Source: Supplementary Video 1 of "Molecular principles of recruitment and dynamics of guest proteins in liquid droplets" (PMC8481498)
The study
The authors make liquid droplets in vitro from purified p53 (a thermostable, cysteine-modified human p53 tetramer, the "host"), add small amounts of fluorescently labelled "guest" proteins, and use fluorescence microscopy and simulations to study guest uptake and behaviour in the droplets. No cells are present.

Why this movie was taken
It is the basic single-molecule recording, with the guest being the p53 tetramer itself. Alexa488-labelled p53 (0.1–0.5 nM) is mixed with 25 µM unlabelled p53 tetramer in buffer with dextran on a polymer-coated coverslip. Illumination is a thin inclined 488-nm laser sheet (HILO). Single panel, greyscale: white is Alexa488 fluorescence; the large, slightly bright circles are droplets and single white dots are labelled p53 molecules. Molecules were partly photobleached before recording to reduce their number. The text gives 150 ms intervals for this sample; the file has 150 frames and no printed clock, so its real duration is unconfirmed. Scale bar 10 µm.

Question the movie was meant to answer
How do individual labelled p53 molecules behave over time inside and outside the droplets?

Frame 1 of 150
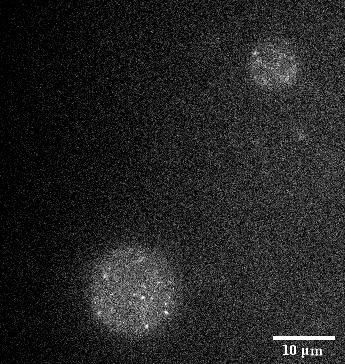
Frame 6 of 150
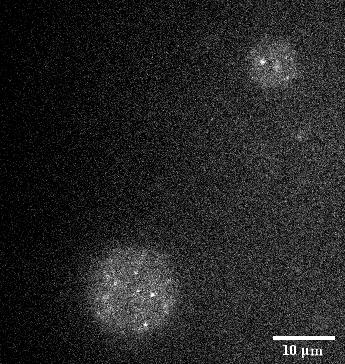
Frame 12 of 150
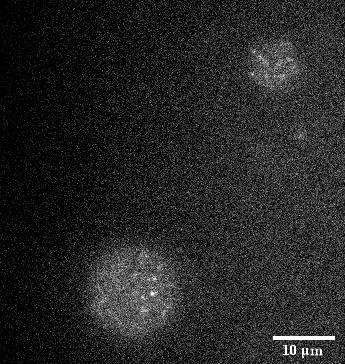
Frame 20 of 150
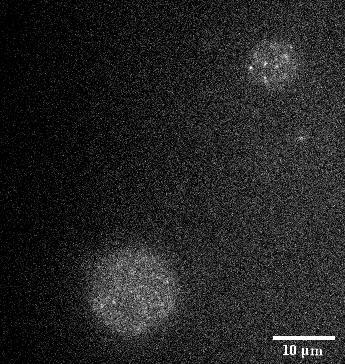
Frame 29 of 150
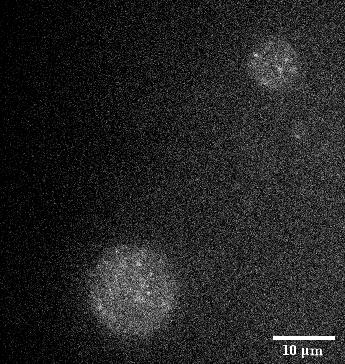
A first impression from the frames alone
The place of the longest-held molecule is already occupied before it is recognised and again after it is lost. Seen: the notes date the top molecule to frames 48-49 and its loss to frame 136. Weak or broad signal lies within about 1 µm of the same region in many earlier sampled frames (1, 5, 9, 29, 30, 35, 39, 43, 46, 47), and spots return there at 143, 145 and 150. It looks empty at frames 18-22 and 137-141. Inference: this may be a small dense-phase region that favours retention, holding one or more labelled tetramers in turn, rather than one unusually sticky molecule. A small aggregate of host p53, or an adsorbed patch on the coverslip, would also do this.

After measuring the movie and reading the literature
A revisited droplet spot, not shown sticky
In one of the two droplets filmed, labelled p53 appears near the same place before and after its longest-watched molecule; this is busier than free wandering usually gives, but one place in one movie cannot show that the place itself holds molecules.

The test the claim most needs, host density or many recordings of one droplet, cannot be run: there is one movie, two droplets and one such place. The other two movies are captioned as simulations.

Does a place inside a p53 droplet keep labelled p53? What is seen is real signal. Noise is independent between frames and none repeat. The strong spot runs from 48-49 to 135. Earlier, weak detections lie there in frames 1-9, the place is nearly empty in 10-28, a sharp spot sits about 0.5 µm away in 29-37, and a glow in 38-47 sharpens into the long-held spot. Later, 136-141 is empty, and a spot returns 0.7-0.8 µm lower at 144-148.

How unusual is this? Rotating other tracks about the droplet centre gave 2.7 expected frames before 35 against 11 seen, and 0.9 after 135 against 6 (summed p 0.004, place chosen afterwards). Frames 1-28 alone are at chance (p 0.17), so much of the early excess adjoins the long track. None of 5 places tested in the smaller droplet showed the effect.

Free diffusion explains each feature alone. Other tracks move at about 0.038 µm²/s, near the published 0.031, and a defocused molecule moves about half a micrometre in two seconds. Without any trap, a longest track of at least 101 frames occurred in 17% of runs and comparable outside occupancy in 14%.

Together they are less common, which counts against my preferred reading: both occurred in 2.7% of 300 trap-free runs, and the busiest place reached the observed occupancy in 5 of 120 runs (1 of 120 within 4 px), against 12 and 15 of 120 with a planted trap. The long track is also about half as mobile as the others. A place, one slower molecule, or multi-dye labelling not in my model could each add this. Focus depth and bleaching were assumed, so these percentages are approximate. Apparent doublets are no commoner than in other tracks or synthetic single spots.

The paper very probably plots this droplet in Fig. 4A, where the densest trajectory cluster lies at this place without comment; Figs 1, 5 and 6 do not address it. Confining domains are reported for FUS condensates from many tracks (PMC12047979).

Verdict: the signal is partly as described. Ordinary diffusion with refocusing remains most likely (65%), a retaining place is possible (about 12%), and the movie cannot decide. The next step is to pool positions from many recordings of one droplet, with host imaged in a second colour.

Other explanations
1. A region that retains several tetramers in turn (about 13%). For: the whole-movie occupancy is 2-3 times more frequent with a planted trap (12 and 15 of 120) than without (5 of 120) at 6 px, and 3 and 9 vs 1 at 4 px. Against: mostly still rare with a trap; frames 1-28 alone at chance; empty 10-28; nothing similar at 0 of 5 places in the other droplet. The rotation test has little power: with the longest track in the trap it reached the observed p in 4 of 17 and 0 of 23 runs.
2. One slower molecule, small aggregate or adsorbed patch (about 15%). For: lower D, long retention, faint excess in empty frames. Against: it wanders about 1 µm, is absent for 10-28 and 136-141, and the coverslip was polymer-coated.
3. Blinking or brief defocus of the same molecule, returning at 142-148 (overlaps with the best explanation; identity untested). Distance 0.7-0.8 µm is about twice the predicted 8-frame rms of 0.39 µm, so a different molecule is equally possible; a faint spot lay above at (250,140), frames 130-148.
4. Two molecules held together (frames 55-61, 100-108): not supported. Two-spot fits win in 18/88 site frames, 45/213 other-track frames, 53/300 synthetic single spots and 148/300 true pairs.
5. Repeated frames or drift (under 2%); fitted centre moves about 0.3 µm in x.
Remaining probability: unlisted causes.

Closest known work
Nearest: PMC12047979 (opened, passages). FUS condensates: localisation maps show nanometre-scale domains confining FUS and RNA. Same: places that restrict diffusion and lengthen residence. Differs: tethered condensates, many tracks, classified confinement, other proteins. Left as new here: only a possible case in a p53 droplet, resting on one place.
PMC10264073 (opened, passages): molecules in condensates switch between confined and mobile states; many tracks, PSD and designed FUS systems, no p53.
PMC9061845 (opened, passages): same group, FUS droplets, D 0.074 µm²/s; void trapping proposed for large folded guests.
PMC12262706 (abstract opening only): whole-condensate motion can distort tracking.
PMC8481498 (source, opened).

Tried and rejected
Site occupancy percentile alone: frames 35-47 belong to the linked long track. First simulation: density too low (2.8 per frame) and trap without effect. Second: right density, but I compared duration with 88 frames instead of the linked 101, and it could not tell trap from no trap; replaced by checks, which weakened my reading. Fixed-site comparison in a check (0.0% without trap) is not corrected for choosing the place; a check is. Two-spot fits: about 20% false positives. A check crashed after printing occupancy; the intensity test was redone in a check. Second-colour host density cannot be measured here.

